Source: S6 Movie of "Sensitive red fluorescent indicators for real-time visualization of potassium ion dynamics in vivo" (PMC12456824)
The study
The authors engineer two red genetically encoded potassium indicators, RGEPO1 (displayed on the outer cell surface) and RGEPO2 (in the cytoplasm), and test them in solution, HEK293FT cells, cultured mouse neurons and astrocytes, brain slices and awake mice.

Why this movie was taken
It is part of testing RGEPO2 in primary cortical astrocytes from newborn C57BL/6 mice, transfected with a plasmid carrying the sensor. Red is RGEPO2 in the cytoplasm, designed to get brighter when potassium around it rises. The cells are bathed in a series of KCl buffers between 0 and 200 mM, without the ionophores valinomycin or CCCP that would let potassium cross the membrane artificially. The times of the buffer changes are not printed. Single panel, wide-field microscope, 20–25 °C. The printed clock runs from 0 to 3384 s (about 56 min), which averages about 3 s per file frame, though many file frames are repeats. Scale bar 20 µm.

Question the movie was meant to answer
Does the sensor signal inside astrocytes change as the potassium concentration outside is changed, and if so how and when?

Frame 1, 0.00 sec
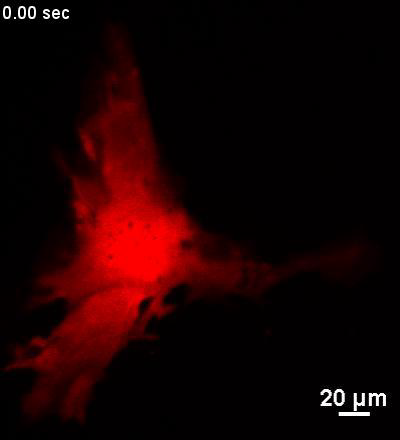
The cell in view is a cultured cortical astrocyte filled with RGEPO2, so its brightness depends on cytoplasmic potassium but also on how much sensor lies in the light path. The sensor fills a broad, flat body and spreads into tapering sheets and one long thin process, the flattened form typical of astrocytes on a dish. The centre is brightest, probably because the cell is thickest around the nucleus and wide-field light sums through that depth; it looks near saturation, so rises may be easier to read in the thinner arms. Small dark spots there are probably vacuoles or other organelles that exclude the sensor. A curved boundary beneath the body may mark an overlapping second cell or a fold.

Astrocytes generally hold potassium near 100 mM or above using Na⁺/K⁺-ATPase, while Kir4.1 channels make the membrane highly potassium-permeable; NKCC1 can add further uptake. Without ionophores, changing bath KCl tests whether these native routes let internal potassium follow external potassium, and how quickly. Volume changes could also dilute or concentrate the sensor.

At time zero the astrocyte is spread and intact, with no obvious swelling or blebbing. This is the baseline; one intensity cannot give a potassium concentration, and the starting buffer is not stated.

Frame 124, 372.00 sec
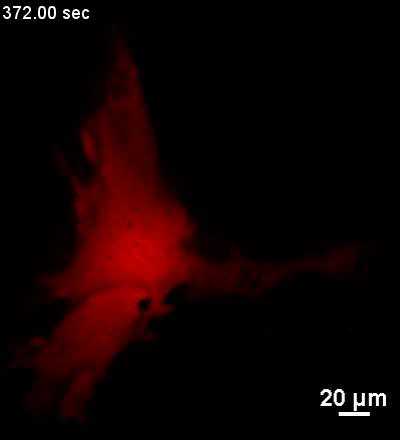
The astrocyte's RGEPO2 signal falls in two stages, and only the second looks like a response to the bath. In the first 18 s every part dims by about a sixth to a fifth. So uniform a loss at the start of illumination is more likely sensor photophysics or lamp settling than K⁺ leaving. The signal then drifts only slightly until about 190 s, apart from isolated dips of about 10% shared by the whole cell, which are illumination flicker.

From about 200 to 270 s the body and upper arm lose about 20% and the thin sheets beside the body more than half, while the lower lobe loses only about 10% and the long process almost nothing. An abrupt change to a low-potassium bath, with K⁺ leaving through native channels, would fit. Potassium should be nearly even across connected cytoplasm, though, so the unequal loss implies a change in shape or focus as well.

The slit beside the lower lobe closes to a small round hole, fine edge projections shorten, and most dark spots in the body blur. Mild swelling, which dilutes potassium and sensor and draws cytoplasm from the thin sheets, would fit; defocus could also blur the spots. From about 270 s the lobe, long process and upper arm brighten again by 10-20% while the body stays flat, perhaps partial volume recovery.

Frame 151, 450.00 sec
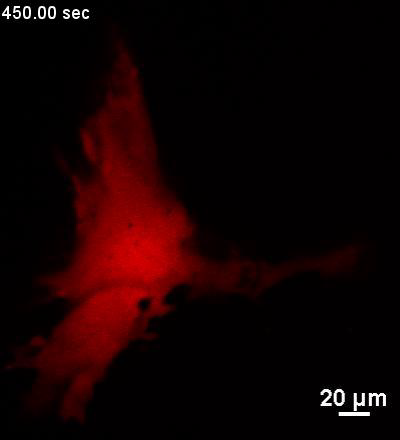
The astrocyte now gives its first clear RGEPO2 rise, most simply read as cytoplasmic potassium recovering. From about 385 to 450 s the lower lobe brightens by roughly a quarter, the upper arm and body by about 15%, and the long process by a little over 10%. The whole cell shares the climb and bleaching cannot cause it.

If bath KCl had just been raised, a smaller outward gradient for K⁺ through channels, plus uptake by Na⁺/K⁺-ATPase and NKCC1, could let internal potassium climb. In other cultured mouse astrocytes, internal potassium followed bath potassium between 3 and 10 mM without ionophore (PMC4183569).

The cell's outline and the round hole beside the lower lobe keep their size, so any earlier swelling has not visibly progressed. Some fine edge projections look slightly crisper, and the lobe gains more than the body, so a small focus shift or slight volume loss probably contributes too.

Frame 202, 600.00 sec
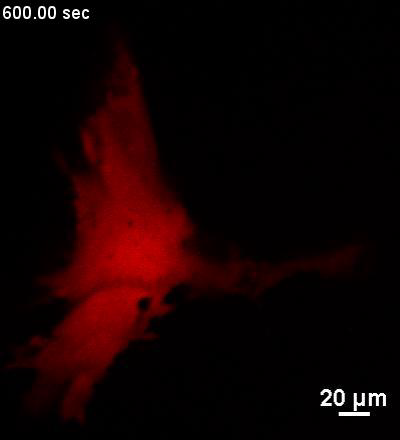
The astrocyte keeps gaining RGEPO2 signal, but ever more slowly, as expected if cytoplasmic potassium is approaching a new balance. Between 450 and 600 s the lower lobe and upper arm brighten by a further 13-16%, and the body and long process by about 7-8%, with most of the lobe's gain made by about 560 s. The rise that began near 385 s is therefore sustained and not a passing fluctuation; whole-cell dips of about 10%, including the one at 600 s, are illumination flicker.

K⁺ uptake by Na⁺/K⁺-ATPase and NKCC1 catching up with leak through channels would give such a slowing curve, but so would a sensor nearing the end of its response to a small step.

The base of the long process stays nearly flat while the lobe, arm and the process beyond it gain. Potassium should even out over minutes, so local thickness or focus probably adds to the differences. The outline and the round hole stay the same size, so there is no sign of further swelling or retraction.

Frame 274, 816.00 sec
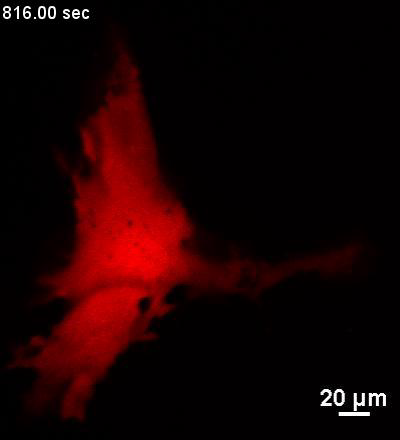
The astrocyte makes a second, faster RGEPO2 rise, probably because cytoplasmic potassium is climbing again. The signal sits on a near-plateau until about 750 s, then strengthens from about 760 s and is still rising at 816 s. By then the body and upper arm are about a quarter brighter than before the rise, and the lower lobe and long process nearly a fifth. A cell-wide rise fits potassium entering across the membrane and evening out through the cytoplasm better than local thickening does.

If bath KCl was raised shortly before, the membrane would depolarise and K⁺ loss through channels would shrink or reverse, while Na⁺/K⁺-ATPase and NKCC1 carried K⁺ inward. In cultured mouse astrocytes barium did not block fast K⁺ uptake, pointing to routes other than Kir channels (PMC4183569). Accumulation over tens of seconds, without ionophore, would suit such routes, but the buffer change itself is not visible.

Small organelle-like dark spots and edge projections also look sharper, so refocusing or mild shrinkage that concentrates both sensor and potassium may contribute. The outline and the hole beside the lower lobe barely change, which argues against a large volume shift.

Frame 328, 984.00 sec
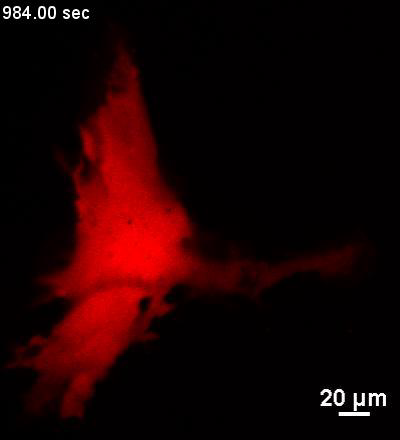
The astrocyte's RGEPO2 signal completes this rise, supporting the idea that its cytoplasmic potassium has climbed. Most of the gain is made by about 880 s, about two minutes after it began; the lower lobe and body then nearly level off, while the upper arm and long process creep up to 984 s. The long process shares the rise fully, ending about a quarter brighter than at 816 s, as expected if potassium evens out through connected cytoplasm. The body's centre is near saturation, so its levelling off cannot show that potassium has stopped rising, but the unclipped lower lobe levels too.

The small organelle-like dark spots become fainter while the signal rises, so sharper focus, suggested earlier, is now a weaker explanation. Slight swelling could blur them: in other studies astrocytes swell in high potassium (PMC3749512). Yet the outline and the hole beside the lower lobe change little, so swelling remains a guess, and a focus drift could also hide the spots. A sustained rise over minutes fits net K⁺ gain through native channels, pump and cotransporter, but does not show which dominates.

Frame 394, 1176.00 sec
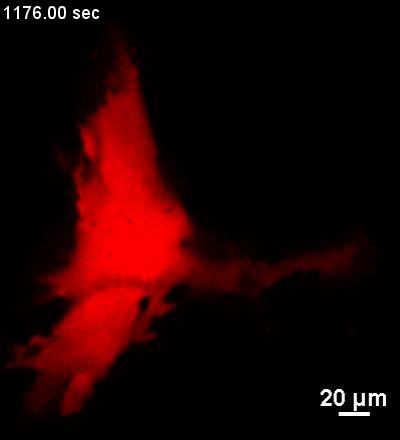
The astrocyte enters a third RGEPO2 rise, most simply explained by another gain in cytoplasmic potassium. The signal is nearly flat in the lower lobe until about 1080 s, climbs fastest around 1110-1120 s, and slows by 1176 s. Across the interval the upper arm gains about 30%, and the lower lobe and long process about 15-17% each. Plateau followed by renewed climb suits a further step up in bath KCl, with K⁺ entering through native channels, pump and cotransporter until a new balance is reached. The step is not visible, but this rise starts about 320 s after the previous one, which began roughly 370 s after the first; such even spacing suits timed buffer changes.

The body's near-saturated centre widens and hides any further increase there. The long process and upper tip share the rise, so this is not just cytoplasm shifting into the body. The arm gains more than the lobe and creeps upward between steps, so local thickness or focus may add to it. The outline and the hole beside the lower lobe stay nearly constant, and small dark spots along the body's edge become clearer, giving no support to the earlier guess of swelling.

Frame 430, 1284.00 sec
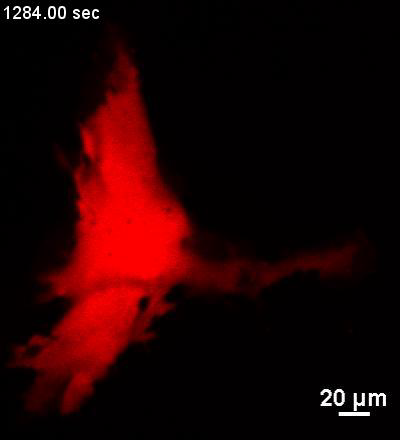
The astrocyte holds the higher RGEPO2 level it reached after the latest rise, so its cytoplasmic potassium has probably settled near a new balance. From 1176 to 1284 s the lower lobe gains only about 2% and the upper arm about 5%. Both are below display saturation, so their levelling is more informative than that of the clipped body centre. Holding the gain for nearly two minutes fits sustained K⁺ accumulation better than a brief disturbance. At such a balance, K⁺ entry through the pump and cotransporter would match loss through channels, though a sensor nearing its upper range would also look flat.

The long process creeps up by a further 8% or so, keeping pace with the rest of the cell and slightly exceeding it. Slow equilibration along it, or a small gain in thickness there, could both do this. The outline, the hole beside the lower lobe and the larger organelle-like spots stay in place, giving no sign of appreciable swelling or shrinkage.

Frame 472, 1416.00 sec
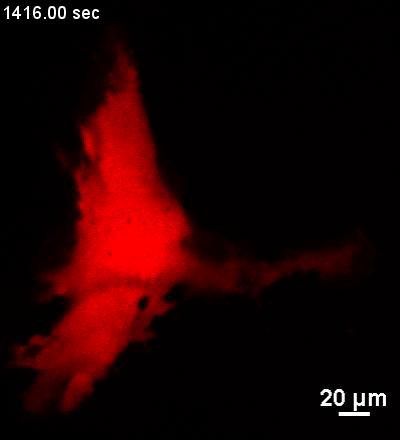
The astrocyte holds its raised RGEPO2 level, so its cytoplasmic potassium stays near the balance reached after the third rise. To 1410 s the lower lobe and long process change by no more than about 2%, and the upper arm creeps up about 6%. The drop of about 10% in the last frame is not potassium loss. It strikes the body, arms and long process in the same proportion at once, like the other isolated dips in this recording, as a flicker in illumination would; no K⁺ flux would act so evenly.

A steady lobe for more than two minutes also limits bleaching here to a slow loss, unless a small continuing potassium gain hides it. The hole beside the lower lobe and the outline barely change, so cell volume is probably stable too.

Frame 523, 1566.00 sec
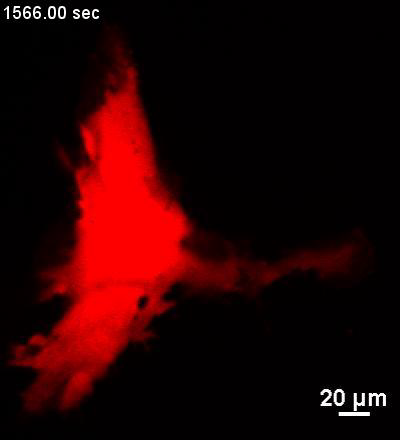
The astrocyte makes a fourth RGEPO2 rise, most simply read as another gain in cytoplasmic potassium. It starts at about 1420 s, is fastest around 1440-1450 s and is nearly complete by 1500 s. The lower lobe gains about 15%, the long process about 10%, its base about 25% and the upper arm at least 20% before it nears clipping; most of the body is clipped, so its plateau is uninformative. The lobe's gain is smaller than in the rise from about 760 s, which may mean that the sensor is approaching its upper range or that internal potassium follows the bath less closely. The lobe then slips by about 3% to 1566 s.

A larger KCl step would depolarise the membrane further and could drive K⁺ inward through open channels, alongside pump and cotransporter uptake.

Shape contributes too. The faint thin sheets flanking the body brighten by about half, far more than the lobe, and the body's margin toward the long process becomes mottled, so cytoplasm may be redistributing between thick and thin parts. If the buffer is hypertonic, shrinkage could also concentrate sensor and potassium. The hole beside the lower lobe stays open.

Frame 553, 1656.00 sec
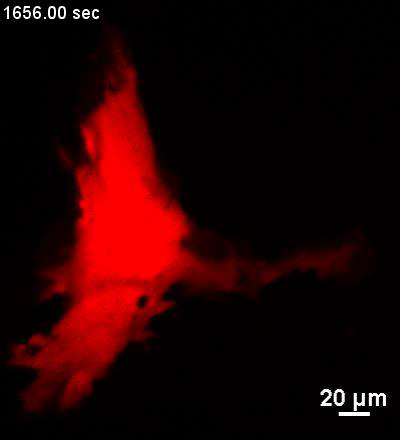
The astrocyte largely holds the RGEPO2 level it reached after the fourth rise, so K⁺ entry and loss are probably near balance. The unclipped lower lobe slips by about 4% between 1566 and 1644 s and the upper arm and long process by about 2%, a gentle loss that slow bleaching or a slight fall in potassium could equally explain.

The sharper dimming at 1656 s is again a proportional loss of about 10% in the unclipped parts of the cell, with the clipped area shrinking to match. That pattern belongs to the illumination flicker and says nothing about K⁺ leaving.

The outline and the hole beside the lower lobe stay nearly constant, so gross swelling is unlikely.

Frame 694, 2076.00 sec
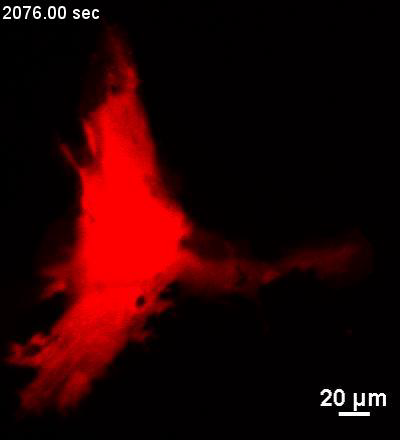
The astrocyte gives a fifth, smaller RGEPO2 rise and then slowly loses part of it. The lower lobe gains about 6% between about 1735 and 1770 s, the thin sheets flanking the body about 30%, and the long process only about 2%; the upper arm is too near clipping to compare. The onset follows the fourth by about 315 s, again suiting a timed KCl step. The small gain in the lobe suggests that RGEPO2 is nearing saturation or that the cell accumulates little more potassium. The large gain in the sheets implies that cytoplasm also moves into them, or that focus there improves.

From about 1840 s the lobe and upper arm fade by about 9-10% to 2076 s, while the upper tip brightens by about a fifth. Opposite trends in connected cytoplasm cannot both report potassium, so redistribution of cytoplasm or focus drift is shaping the signal here, with slow bleaching beneath it.

Streaks appear in the lower lobe, perhaps cytoskeletal bundles or folds that exclude sensor, a fine projection beside the upper arm becomes distinct, and the hole beside the lower lobe narrows. Mild shrinkage or a slow contraction of the cell would fit, though the stable outline argues against a large volume change.

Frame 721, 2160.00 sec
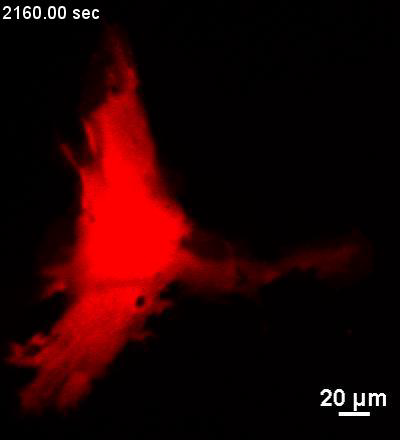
The astrocyte barely changes: it continues the slow loss of RGEPO2 signal under way since about 1840 s, with no step in cytoplasmic potassium. The lower lobe, long process and upper arm slip by only about 1-4% between 2076 and 2166 s. The dips at 2118, 2148 and 2160 s are single-frame losses of about 10% in the same proportion in every unclipped part, so they are illumination flicker and not K⁺ leaving.

So slow a loss could be bleaching, or a potassium balance drifting slightly toward loss. The outline, the round hole and the fine projection beside the upper arm barely change, so there is no sign of swelling or strong defocus.

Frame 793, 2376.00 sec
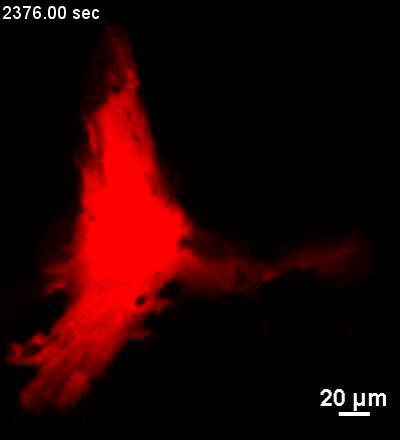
The astrocyte remodels its edge while its RGEPO2 signal changes only locally, so this interval is not a clear potassium response. The upper arm reaches a low near 2226 s and regains about 7% by 2376 s, and the body's clipped area grows by about a tenth. The outer part of the lower lobe stays level and the long process slips slightly. A gain in cytoplasmic potassium should reach these parts within minutes, so cytoplasm moving toward the body and arm is the likelier explanation.

The fine projection beside the upper arm fades mainly between about 2270 and 2310 s and is almost gone by 2340 s, probably retracted or thinned. Its cytoplasm may have drawn into the arm, which brightens over the same minutes. Dark spots and streaks sharpen in the upper arm and lower lobe, and the dark seam below the body fills in. Water loss into a hypertonic high-KCl buffer could do this, concentrating sensor and potassium together, and a focus shift could also sharpen the texture. A further KCl step producing a small K⁺ gain in a nearly saturated sensor cannot be excluded.

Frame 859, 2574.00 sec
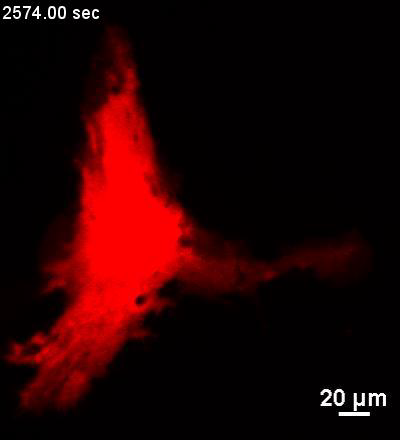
The astrocyte begins to lose RGEPO2 signal at its far ends while its centre still holds. Between 2376 and 2574 s the unclipped lower lobe dims by about 7% and the long process by about 11%, mostly after about 2440 s. The upper arm stays level, and the thin sheets flanking the body brighten by about a fifth or more. Potassium should even out through connected cytoplasm over minutes, so a fall in K⁺ alone would not leave the arm unchanged. Cytoplasm shifting from the lobe and process, on top of slow bleaching, could produce the pattern; so could a slight tilt in focus.

If potassium is falling, K⁺ loss through channels must only slightly exceed uptake by the pump and cotransporter, and the clipped body cannot show it.

The margin facing the long process becomes more scalloped, with crisper dark spots, and the lower lobe looks more granular. Slight thinning or water loss could expose organelles there, but a small focus drift would look similar. The outline and round hole stay put, so volume probably changes little.

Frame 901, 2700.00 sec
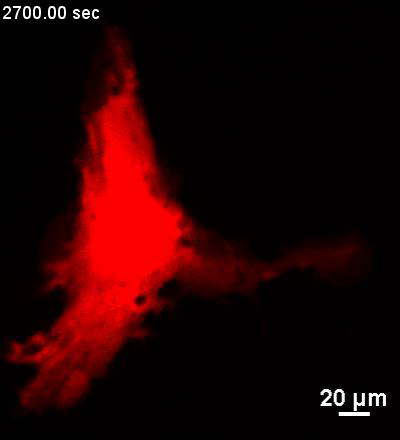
The astrocyte's loss of RGEPO2 signal becomes cell-wide, so its cytoplasmic potassium may be starting to fall. The lower lobe and long process each dim by about 11% between 2574 and 2700 s, and from about 2650 s the upper arm and flanking sheets, which had been holding or gaining, dim as well. The clipped area shrinks, so more of the upper arm and the base of the lower lobe is readable. The brief dips near 2592 and 2616 s are illumination flicker; beneath them the decline is smooth, without a recovery.

K⁺ loss through channels slightly outpacing the pump and cotransporter would fit, and so would bleaching or slow loss of sensor. The lobe is now fading at about 5% per minute, faster than the roughly 2% per minute seen before the first response and just after the fourth rise. Bleaching at that earlier pace would not account for all of it.

The outline, round hole and scalloped margin facing the long process stay in place, so the cell shows no new swelling or shrinkage.

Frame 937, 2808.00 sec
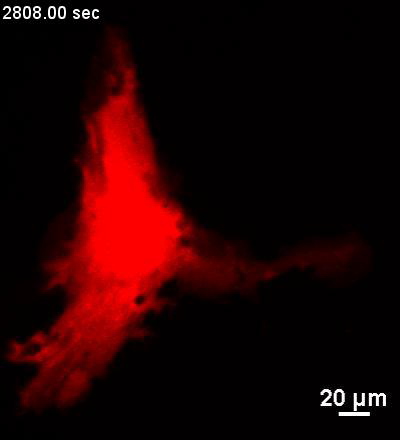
The astrocyte continues a smooth, cell-wide loss of RGEPO2 signal, so any fall in cytoplasmic potassium is gradual. The lower lobe and long process each dim by about 10% between 2700 and 2808 s, and the upper arm by about 7%, at close to 5% per minute in the lobe. The dips near 2718 and 2790 s are illumination flicker and do not alter that course.

So steady a rate, shared by thick and thin parts alike, fits bleaching or slow sensor loss well. A slow net K⁺ leak through channels would look much the same. A sharp drop in bath KCl would be expected to start with a step, and none is seen.

The outline and the scalloped margin facing the long process hold their shape, and the round hole stays open, so dilution by marked swelling is unlikely. The upper arm is still much brighter than before the second rise, whereas the lower lobe has already lost most of its gain since then.

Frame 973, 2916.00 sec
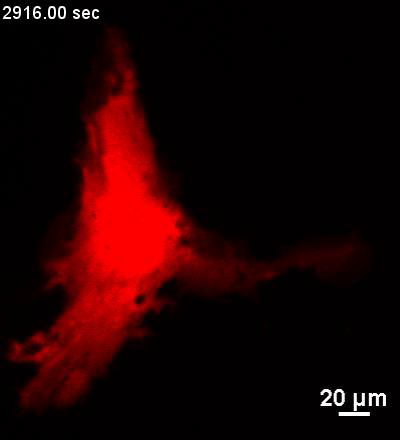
The astrocyte continues its smooth loss of RGEPO2 signal without any step, so its cytoplasmic potassium is at most slipping gradually, with uptake by the pump and cotransporter only slightly behind loss through channels. By 2916 s the lower lobe has dimmed by a further 8% and the upper arm and long process by about 5-7%, and the clipped centre of the body has drawn in.

The steady proportional loss in the lobe, arm and long process again suits gradual bleaching or sensor loss as a large part of it. The long process followed the earlier potassium-like rises as well, however, so its dimming now does not by itself separate bleaching from a slow K⁺ leak.

The outline, round hole and scalloped margin stay in place, so marked swelling is not diluting the sensor. The cell gives no sign of responding to a new KCl step here.

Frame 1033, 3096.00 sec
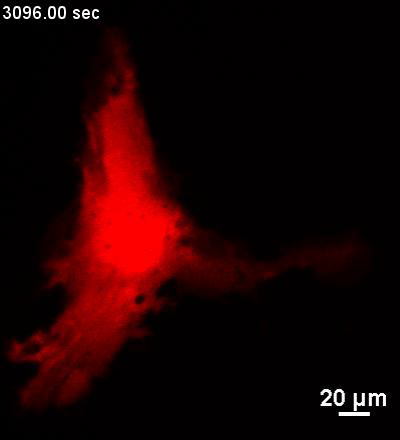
The astrocyte keeps losing RGEPO2 signal at an almost constant proportional rate, so its cytoplasmic potassium may be slowly falling, but the time course fits gradual bleaching at least as well. From 2916 to 3096 s the lower lobe and upper arm each dim by about 13-14% and the long process by about 17%, with no step, pause or rebound. This loss is cell-wide, as most of the earlier rises were.

If K⁺ is leaving, efflux through channels must only slightly exceed uptake by the pump and cotransporter. A sharp drop in bath KCl would probably give a faster, stepwise fall, like the one near 200 s, though slow native transport could smooth it.

Small organelle-like spots become visible within the body, mainly because the signal there drops below display saturation; they need not be new vacuoles. The outline, round hole and scalloped margin stay in place, so dilution by marked swelling remains unlikely.

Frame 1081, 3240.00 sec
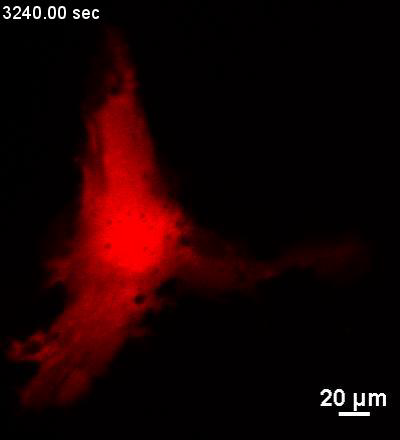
The astrocyte keeps losing RGEPO2 signal at much the same proportional rate, about 5-6% per minute in the lower lobe and upper arm, and ends at its lowest level of this stretch. The long process dims with them and the body's clipped centre shrinks.

A fall so steady and so even suits bleaching or slow sensor leakage. Bleaching at a constant rate is not the whole story, though: the unclipped lobe lost only about 2% per minute before the first response and just after the fourth rise. Either continuing potassium gain was masking bleaching at other times, or something now adds to the loss. K⁺ efflux through channels, slightly outpacing the pump and cotransporter, is one candidate; focus drift is another.

More organelle-like spots emerge in the body, mostly because less of it is clipped. The round hole looks slightly hazier, but the outline holds, so neither marked swelling nor membrane rupture is evident.

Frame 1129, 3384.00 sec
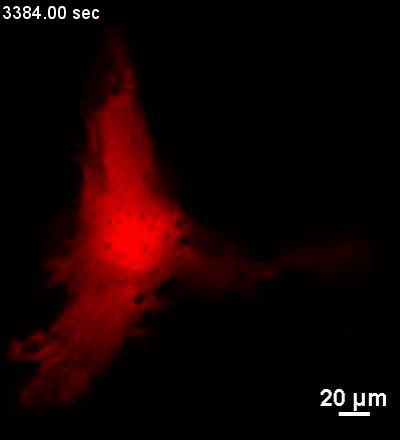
The astrocyte ends the recording still slowly losing RGEPO2 signal, consistent with a modest fall in cytoplasmic potassium, with bleaching or slow sensor loss as alternatives. The lower lobe, upper arm and long process each lose a further 10% or so from 3240 to 3384 s; the dip at 3312 s is illumination flicker. The outline, round hole and organelle-like spots stay put, so the cell finishes intact, with no marked swelling.

Over the whole movie, RGEPO2 fell near 200 s, rose in five steps starting near 385, 760, 1080, 1420 and 1735 s, and later faded smoothly. The lower lobe and long process both roughly tripled from their low near 260 s to about 1520 s. That suits native channels, pump and cotransporter letting internal potassium partly follow the bath without ionophore, with the even spacing of the rises suggesting timed KCl steps. Without buffer times, the movie alone cannot tie any step to a KCl change. A potassium-insensitive version of the sensor would help separate K⁺ entry from volume, focus and bleaching.

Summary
The astrocyte carries RGEPO2 in its cytoplasm. Without ionophores, bath potassium can change potassium at the sensor only through the cell's own routes, probably K⁺ channels, Na⁺/K⁺-ATPase and NKCC1, none of which the movie shows directly. After a uniform dimming in the first 18 s, probably photophysical, the signal held to about 190 s. It then fell by about 20% in the body and arm by 270 s, as the cell's edges changed. It rose in five steps starting near 385, 760, 1080, 1420 and 1735 s, the later ones about 315-340 s apart. The lower lobe gained about 42, 31, 15, 16 and 5% in turn, with near-plateaus between, as expected if K⁺ entry and loss reached new balances. The lobe and long process both roughly tripled from their low near 260 s to about 1520 s. The lobe then drifted down apart from the fifth rise. After about 2650 s the whole cell faded smoothly, the lobe by about 5% per minute. By 3384 s the lobe and long process were no brighter than at 0 s, but the upper arm remained brighter. Isolated whole-cell dips of about 10%, including those at 1416, 1656 and 2160 s, are illumination flicker. The cell stayed intact, though its edges and surface texture were remodelled.

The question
Partly. The astrocyte's RGEPO2 signal clearly changes without ionophore: one fall, then five rises shared across the cell, the second and third taking about two minutes to near a plateau. Evenly spaced steps fit internal potassium following a rising series of KCl buffers, and their shrinking size in the lobe fits a nearly saturated sensor or limited uptake. In other cultured mouse astrocytes internal potassium followed the bath between 3 and 10 mM but rose no further at 15 mM (PMC4183569). However, the buffer times are not shown, so the movie cannot match a step to a KCl concentration or measure a delay. The late fade does not show a response to lowered KCl: it is gradual, whereas surface RGEPO1 in the companion astrocyte movie ends with a fall of about two thirds within some two minutes. Clipping in the body hides the size of the response. Bleaching cannot produce the rises, but volume, focus and pH could contribute; a related potassium sensor, GINKO2, is strongly pH-sensitive (PMC9481166).

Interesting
1. The lasting shape change separates from the signal. The seam below the body fills in and a projection beside the upper arm disappears by about 2340 s, and neither is restored at 3384 s although the signal has fallen. Shape alone therefore probably does not set brightness (moderate confidence). Co-expressing an inert fluorescent protein and imaging in three dimensions would test this.

2. The thin sheets flanking the body change far more than the rest. They lose more than half their signal near 200-270 s, when the lower lobe loses about 10%, and gain about 50% and 30% in the fourth and fifth rises, when the lobe gains 16% and 5%. Potassium should be nearly even across connected cytoplasm, so these steps probably also move water or cytoplasm between thick and thin parts, or shift focus (moderate confidence). Ratio imaging against an inert fluorescent protein, with logged and mock buffer exchanges, would distinguish these.

3. The late fade is nearly exponential, at about 5% per minute in the lobe and close to that in the arm and long process, against about 2% per minute in the lobe before the first response. Bleaching or sensor loss could dominate, perhaps with some K⁺ efflux (low confidence). Imaging with unchanged KCl, and with less frequent illumination, would test this.

